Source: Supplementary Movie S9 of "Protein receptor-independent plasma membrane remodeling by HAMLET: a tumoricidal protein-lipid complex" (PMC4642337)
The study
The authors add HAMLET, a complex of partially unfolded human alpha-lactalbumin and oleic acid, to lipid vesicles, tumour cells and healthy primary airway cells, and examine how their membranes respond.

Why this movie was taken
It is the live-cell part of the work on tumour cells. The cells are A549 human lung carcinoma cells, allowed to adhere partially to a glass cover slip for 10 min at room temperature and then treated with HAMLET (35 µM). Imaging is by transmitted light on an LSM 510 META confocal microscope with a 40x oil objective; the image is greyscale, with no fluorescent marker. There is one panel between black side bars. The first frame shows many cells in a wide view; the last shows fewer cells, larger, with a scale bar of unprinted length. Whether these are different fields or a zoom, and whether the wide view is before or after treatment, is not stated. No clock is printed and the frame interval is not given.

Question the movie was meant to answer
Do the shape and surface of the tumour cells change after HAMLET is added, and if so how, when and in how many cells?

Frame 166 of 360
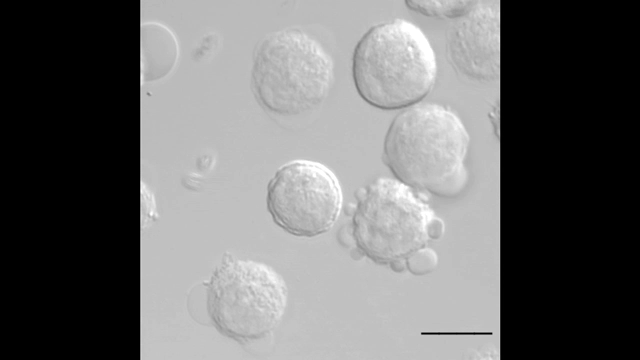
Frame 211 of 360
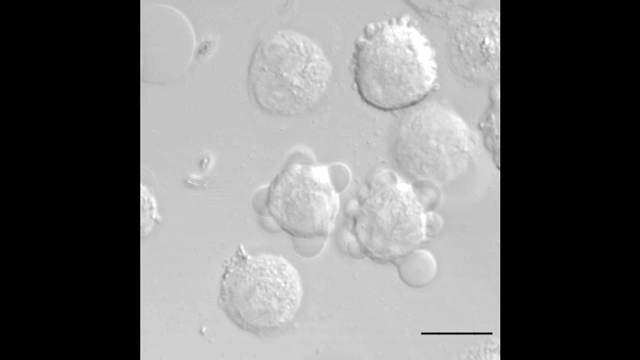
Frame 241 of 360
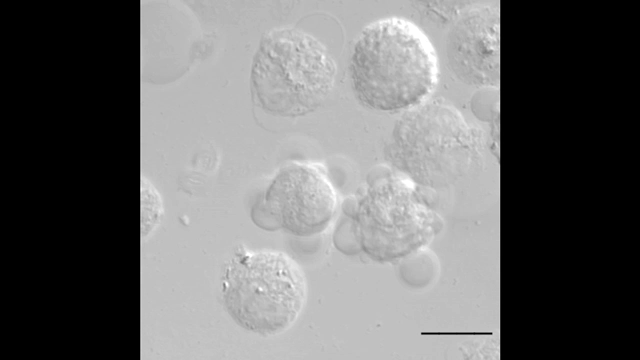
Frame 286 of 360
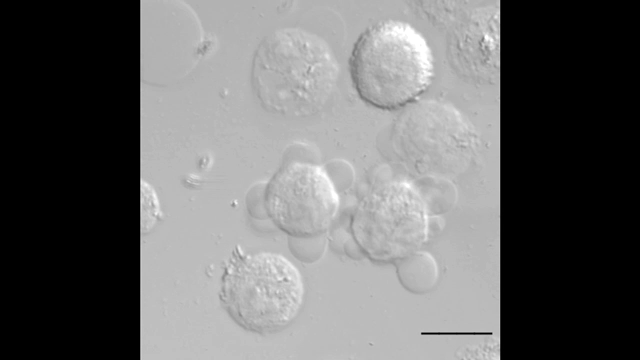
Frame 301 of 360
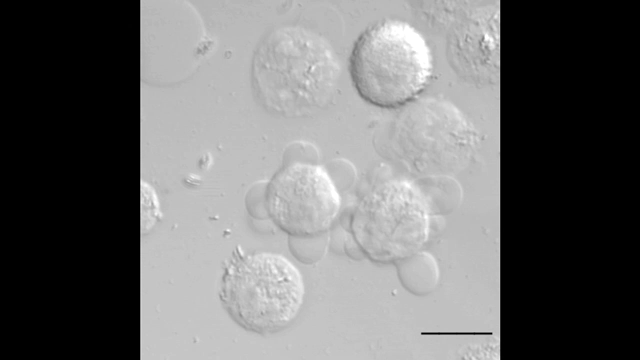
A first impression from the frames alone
An apparently lysed ghost raises a new empty dome, then passes it into its body envelope. Seen: the cell inflates a broad lower bleb, then turns pale in one step while the shell keeps the bleb's outline. Later a different, empty dome rises on its upper side. At 316-359 the body envelope becomes smooth, round and wider as the dome sinks. Inference: membrane and fluid are redistributed between connected compartments after cytosol loss, perhaps as the last membrane-cortex attachments release. A simply torn membrane should collapse, so this suggests resealing or a pore too small to release large molecules.

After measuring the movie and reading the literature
Some pale, dying cells blow a new bubble
In two of four HAMLET-treated tumour cells seen to turn pale, a new clear bubble grew from the surface during or after the fading, and in one of these it later shrank, but the movie does not show that cell contents leaked or that the bubble emptied back into the cell.

The strongest part of the first reader's inference, that a dome passes its contents into the body envelope, is not supported by measurement. The tests it needs (leakage dyes, membrane stain, z-stacks, bleaching) cannot be run on this movie. What can be checked is shape over about 24 stills, each held for about 15 frames, with no clock.

Seen: the upper-left cell pales in one step. Its grey range falls from 73 to 45 between stills 136 and 151, while five of six other objects do not fall appreciably and one falls slightly. The rim of its lower bleb fades about fourfold, leaving a faint shell near the old outline. Loss or dilution of cytosol would do this; the movie does not say which.

Seen: a separate clear dome then rises on the upper side. It is absent at 151 and 24-25 px in fitted radius by 181-196, while focus barely changes. It is about 26 px in a sharp still at 241, and smaller in sharp stills later, 21 px at 316 and 18 px at 356. Focus alone does not explain that; tilt may explain part, since internal texture changes between 301 and 316 more than in two other cells.

Against the coupling: the body arc is 46 px at 271, before the dome shrinks, and 46 px at 316 and 356, with 41.6 px at 331. Widening together with dome loss is therefore not shown. Outward deflation is at least as likely as transfer. Resealing is untested.

Counting the four cells that pale in the zoomed field, a new dome arises in two, and sinks in one. The right cell fades gradually, from 85 at still 151 to 42 at 256, and its dome is first clear around 256, so there the dome arises during or after fading; it then persists. The lower-left cell pales partly and loses its side blebs without raising a dome. The upper-right cell, cut by the frame, shows thin shells but no dome in view. The two other movies opened contain vesicles only.

The best account is a leaky but continuous membrane that still swells, about 0.55; ordinary swelling and blebbing without lysis remains a serious rival.

The source paper reports blebs merging and enlarging, and Fig. 3D shows large clear blebs, but the passages and figures opened do not describe this sequence. The nearest paper opened found blebs enlarging while dyes entered defensin-treated tumour cells. What is left as new is the site and timing of the dome in two cells, and its shrinkage in one. That is a modest new case of a known kind.

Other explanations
A. Focus only: 0.1 as the whole explanation. Against: onset with stable focus; sharp arcs of 26.4 px at 241 but 21.2 and 17.8 px at 316 and 356. For: focus jumps at 196/211, 226/241, 241/256 and 301/316; the dome vanishes at 256; the apparent envelope widening may well be focus.
B. Tilt or roll hides the dome: 0.2 for part of the sinking. For: texture correlation 0.59 at 301->316 against 0.78 and 0.77 in two other cells, and 0.65 at 316->331. Against: rolling should keep the fitted radius, though the arcs are partial.
C. Swollen and diluted, not lysed, with ordinary blebbing: 0.3. For: shells persist, the right cell fades gradually. Against: the one-step fall in the upper-left cell.
D. Dome deflates outward or is shed rather than reabsorbed: 0.35; the flat envelope measurement favours it slightly over transfer.
E. Membrane added by HAMLET lipid or vesicle fusion: 0.1, untested.
Rivals overlap; these do not sum to one.

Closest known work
PMC3968744 (opened, passages; defensin NaD1 on tumour cells): nearest. Large blebs keep enlarging while propidium iodide and 4 kDa dextran enter, then contents are expelled at the bleb. Same: a bleb expands in a permeabilised tumour cell. Differs: dyes prove entry there; the growing bleb is the entry site; blebs do not retract. Left as new here: a bleb at a different site, beginning during/after paling (2 of 4 pale cells), and its later shrinkage (1 cell), with HAMLET.
PMC12547243 (opened, passages; review): NINJ1-deficient cells stay ballooned with gasdermin pores and retain large proteins. Same idea of a permeable, unruptured balloon; different trigger.
PMC5752838 (opened, passages): swelling, rupture and ESCRT-III bubble shedding in regulated necrosis. General.
PMC8293990 (opened, passages): osmotic pressure and cytoskeleton loss in pyroptotic blebbing. General.
PMC5680231 (opened, abstract/introduction passages): alpha-lactalbumin-oleate complexes permeabilise cancer cells; Ca2+/annexin A6 repair counters it; no match for bleb or swelling words.
PMC2826418 (abstract only): HAMLET perturbs artificial membranes.

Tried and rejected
Unconstrained circle fits failed at 301 and 316 (99-150 px) and were replaced by constrained path fits (a check images; a check numbers; a check printout was empty). Envelope-against-dome volume was not computed: the envelope edge is too uncertain and the right side touches a neighbour. No minutes assigned. Some regional drift values were spurious, so texture correlation was used. Right-cell dome fits are unstable at 271 and 301 (22.5-29.4, 20.1-26.9 px). The left-edge giant bubble grows (rightmost edge x 168 to 213), but its parent cell is out of frame, so it is not counted as a ghost. Upper-right corner contrast is unreliable, being cut by the frame. The earlier statement that two cells support the whole post-lysis reading was narrowed after counting all four pale cells.

